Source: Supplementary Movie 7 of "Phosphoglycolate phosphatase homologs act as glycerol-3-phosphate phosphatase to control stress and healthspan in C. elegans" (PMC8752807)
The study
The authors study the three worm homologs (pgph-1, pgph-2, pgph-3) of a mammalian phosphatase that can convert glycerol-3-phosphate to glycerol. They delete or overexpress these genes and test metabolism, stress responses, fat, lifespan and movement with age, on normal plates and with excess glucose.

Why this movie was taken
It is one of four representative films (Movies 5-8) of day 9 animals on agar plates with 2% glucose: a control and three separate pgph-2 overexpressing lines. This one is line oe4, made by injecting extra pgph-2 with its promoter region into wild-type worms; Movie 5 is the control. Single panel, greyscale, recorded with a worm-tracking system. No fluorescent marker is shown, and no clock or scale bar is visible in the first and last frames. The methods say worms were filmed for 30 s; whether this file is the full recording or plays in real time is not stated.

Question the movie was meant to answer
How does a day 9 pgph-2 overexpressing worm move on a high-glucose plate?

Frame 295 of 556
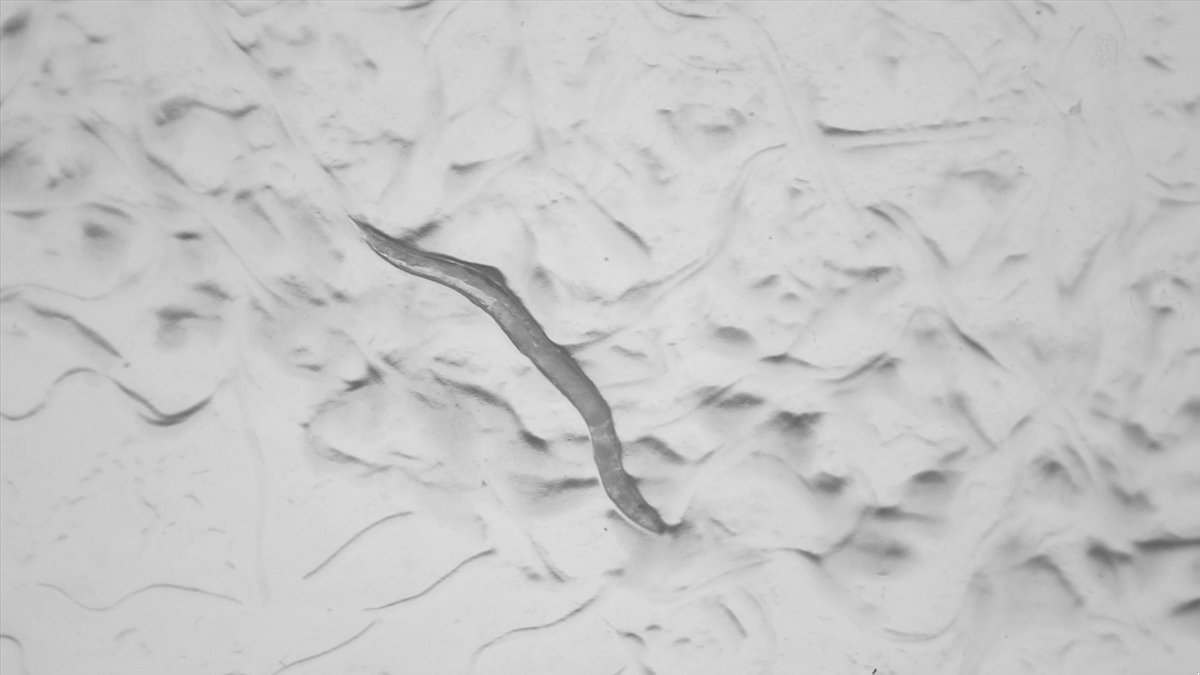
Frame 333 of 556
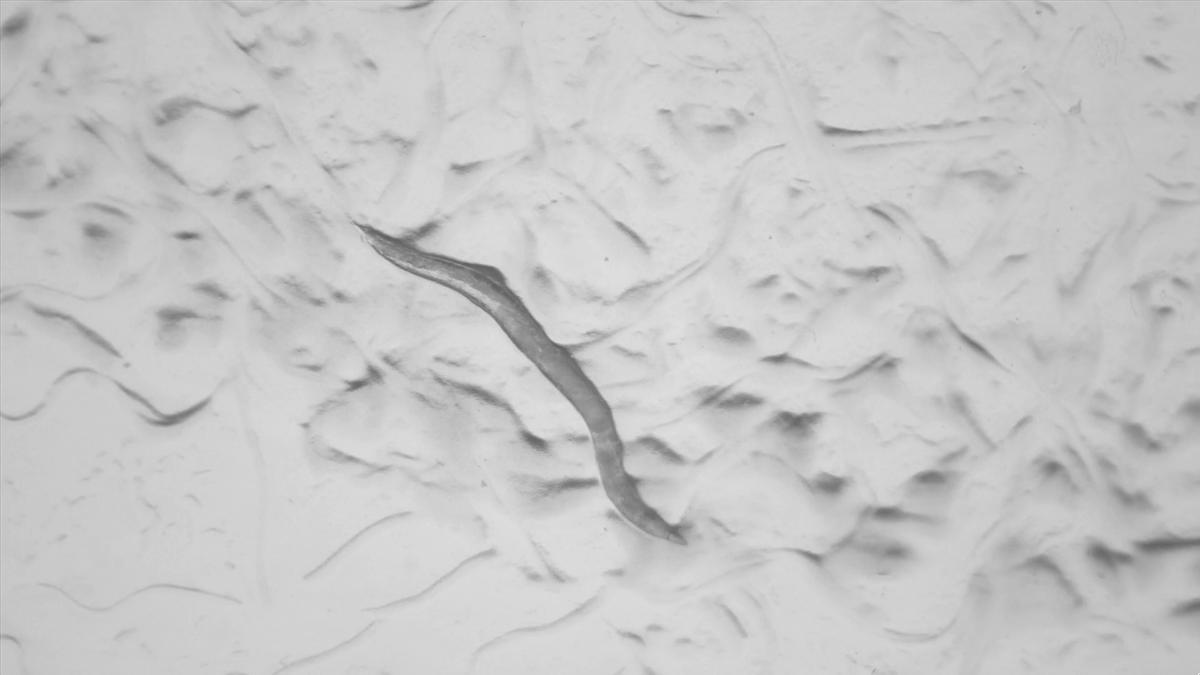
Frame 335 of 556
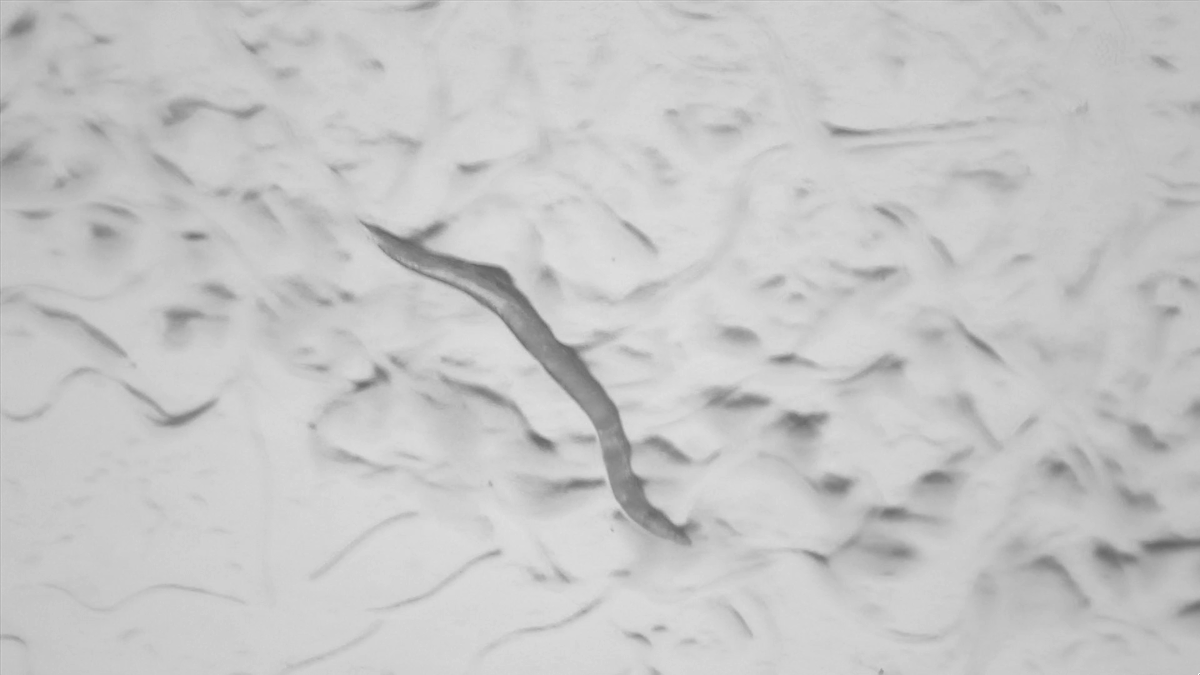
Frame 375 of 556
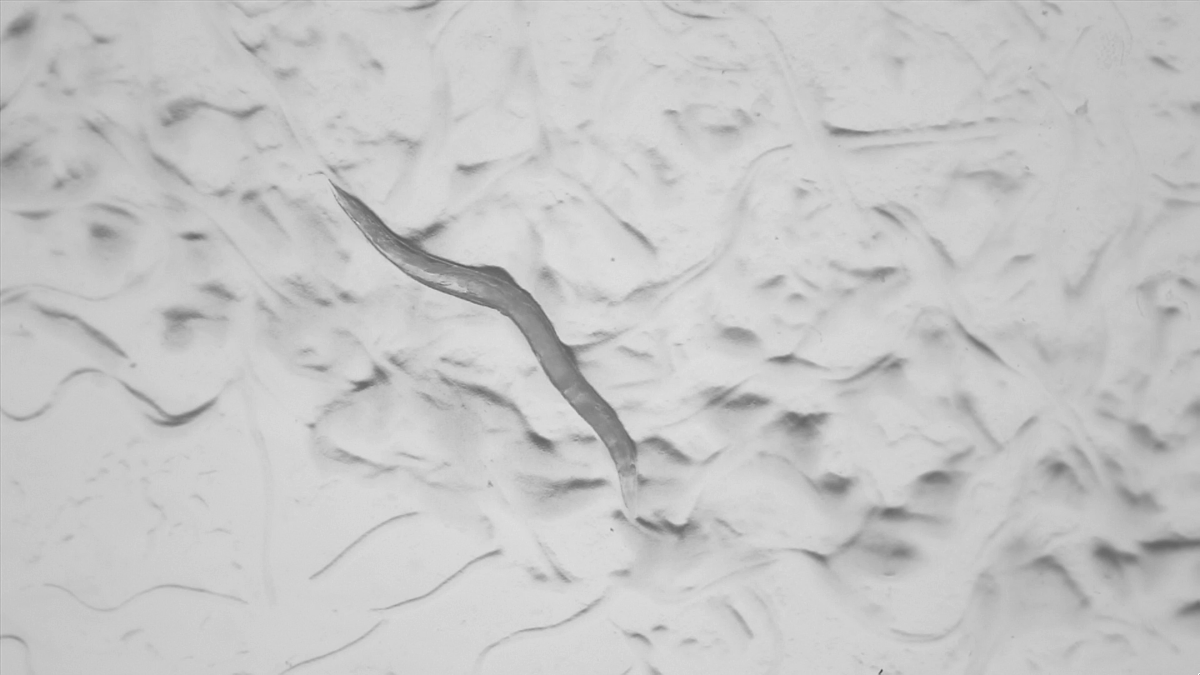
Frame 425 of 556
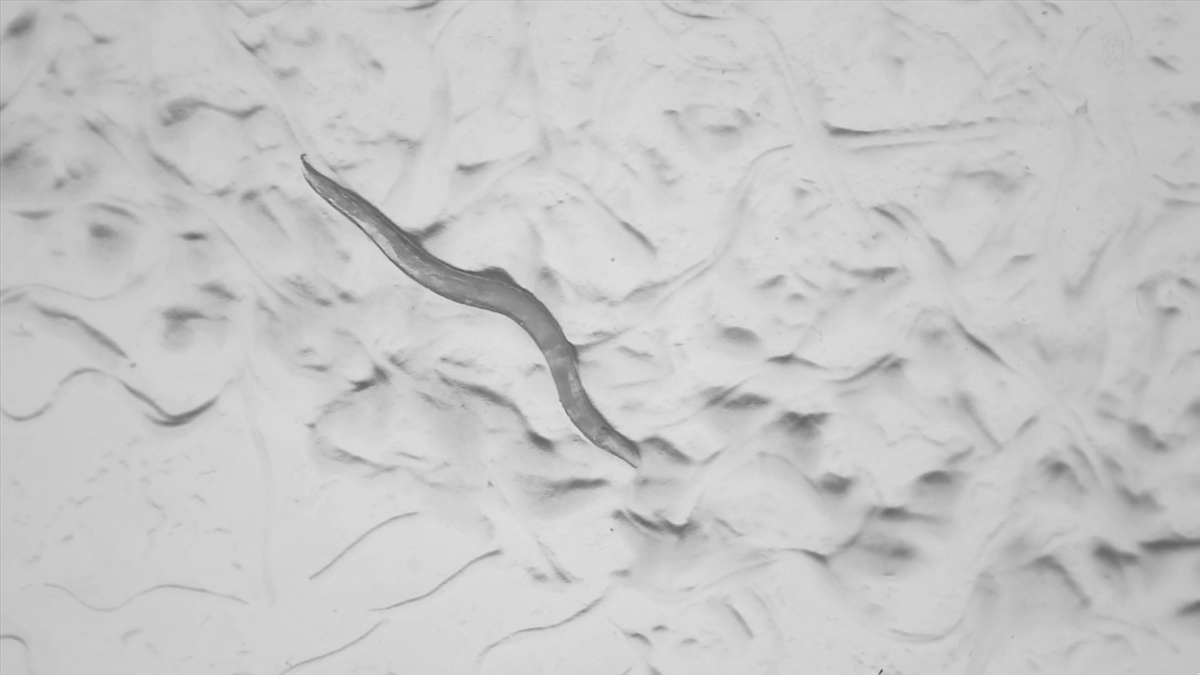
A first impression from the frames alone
A nearly stalled worm reverses fast just after the picture shifts. Seen: the trunk is almost still by about frame 325. Worm and agar grooves then shift together with a focus change near frame 334. Backing begins within a few frames, and the notes put its peak at about three times the early forward speed. Established: plate taps commonly evoke reversals in adults through touch neurons and the AVD/AVA backward circuit. Inference: the jolt probably drove the reversal, so this film mixes spontaneous and evoked movement. It also shows that the slow creep was not the limit of what the trunk muscle could do. In a day 9 glucose-fed worm, evoked and spontaneous speed may age separately, and a film scored only on total movement would miss this.

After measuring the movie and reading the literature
Worm began backing before the picture jolt
An old worm that had almost stopped did reverse faster than it had crept forward, but its trunk was already sliding backward about three frames before the picture jumped, so in this one event the visible jump did not start the reversal.

What could not be tested comes first. There is one worm, one jolt, a compressed file, no vibration record and no jolted control, so the cause of this reversal cannot be settled here.

The worm creeps forward, almost stops, then backs along its own track. The first reader noticed that the picture jumps as this happens and proposed a touch reflex. The jump is real: the agar is still through frame 333, steps about six pixels at frame 334 and briefly defocuses. The reversal is real too. It peaks near 1.6 px/frame, against an early forward median of 0.41 and maximum of 0.70, so "about three times" holds.

The order of events does not hold. I straightened the body and followed its texture. Until frame 329 nothing moves by more than 0.15 px. By frame 333 all five overlapping trunk stretches have slid 0.8-1.4 px tailward, whichever of three reference frames is used, while the agar is in place. In a quiet stretch the same measure never gives comparable tailward motion. The head swings from about frame 329. So the visible jump followed the start of backing. A coarser flow fit gave the opposite sign before the jump, the tail tip had not yet moved, and most of the acceleration comes at the jump. The jump may therefore have boosted the reversal, and an unseen earlier vibration is possible.

Other films make spontaneous backing plausible. Three of five, Movies 1, 3 and 6, contain reversals on a still background. In Movie 3, same line on normal plates, three large picture moves were not followed by immediate backing, but a reversal came about 58 frames after one. Those moves may be smooth stage travel, so this is weak evidence. In the present film slower backing resumes after frame 500 with nothing moving the picture.

One part of the interpretation survives: creeping was not this animal's top speed. That is expected. Published work already separates maximum velocity from on-food crawling (PMC4656132), and describes spontaneous reversals and ageing of tap habituation (PMC3750945). The claim that evoked and spontaneous speed age separately is untested here.

The source paper plots speed and body bends, including for this line on glucose, without separating reversals.

Verdict: real jolt, real reversal, wrong order for the visible jolt as trigger. Most likely an ordinary spontaneous reversal; a small caution for this one clip.

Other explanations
(a) The visible jolt started the reversal: about 5%. For: timing and the known tap reflex. Against: trunk already backing in 5 of 5 bins before the agar moved. The first reader's own refutation criterion is met, though in a compressed file. (b) The same disturbance had an earlier phase invisible in the picture (touch or vibration before the lateral step) and evoked the reversal: about 20%. For: coincidence. Against: no change in sharpness or agar position at frames 326-332; not excluded. (c) Compression moved later worm motion into earlier frames: about 5%. Against: agar does not leak at 330-332 and head motion is progressive over five frames. Separately, a jolt boost on top of an already starting reversal is compatible with the best explanation and with (b); it is untested. The reversal itself is not a registration artefact: body texture moves tailward for over 80 frames in agar coordinates.

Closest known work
PMC3750945 (opened) is nearest: a review of tap withdrawal. It describes spontaneous reversals as a behaviour sharing command interneurons with the tap circuit, and reports ageing changes in tap habituation (Beck and Rankin 1993; Timbers et al. 2013, as cited there). Same: spontaneous versus tap-evoked reversal and ageing. Differs: controlled taps, no glucose or pgph. PMC4656132 (opened): maximum velocity in 30 s declines with age, and on-food motility underestimates ability, demonstrated for daf-2. Same: usual crawling is not the limit of ability. Differs: bacteria-free plates, no jolt or reversal analysis. PMC12831135 and PMC10617738 (abstracts only): speed within tap-evoked reversals; locomotor state gating evoked reversal. Left as new: only that this particular clip contains a jolt overlapping a reversal, a technical note.

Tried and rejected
Rigid per-bin flow gave a headward sign before the shift; replaced by straightened texture tracking, then checked with three references and a blank. Dense flow with a 4-frame lag straddled the jolt, not used for onset. Endpoint tracking failed in the main movie (grooves merge with the mask) but worked in Movies 1 and 6. My first statement that Movie 3 showed only forward crawling after picture moves was too broad: a check centroids hinted at backing near frame 583-593, and checks confirmed a reversal there. Registration during fast moves in Movie 3 is unreliable, so only still intervals were used. Movies 2 and 4 were not opened (limit of five). Micrometre speeds are not given: no scale bar or known frame rate. A check returned nothing.

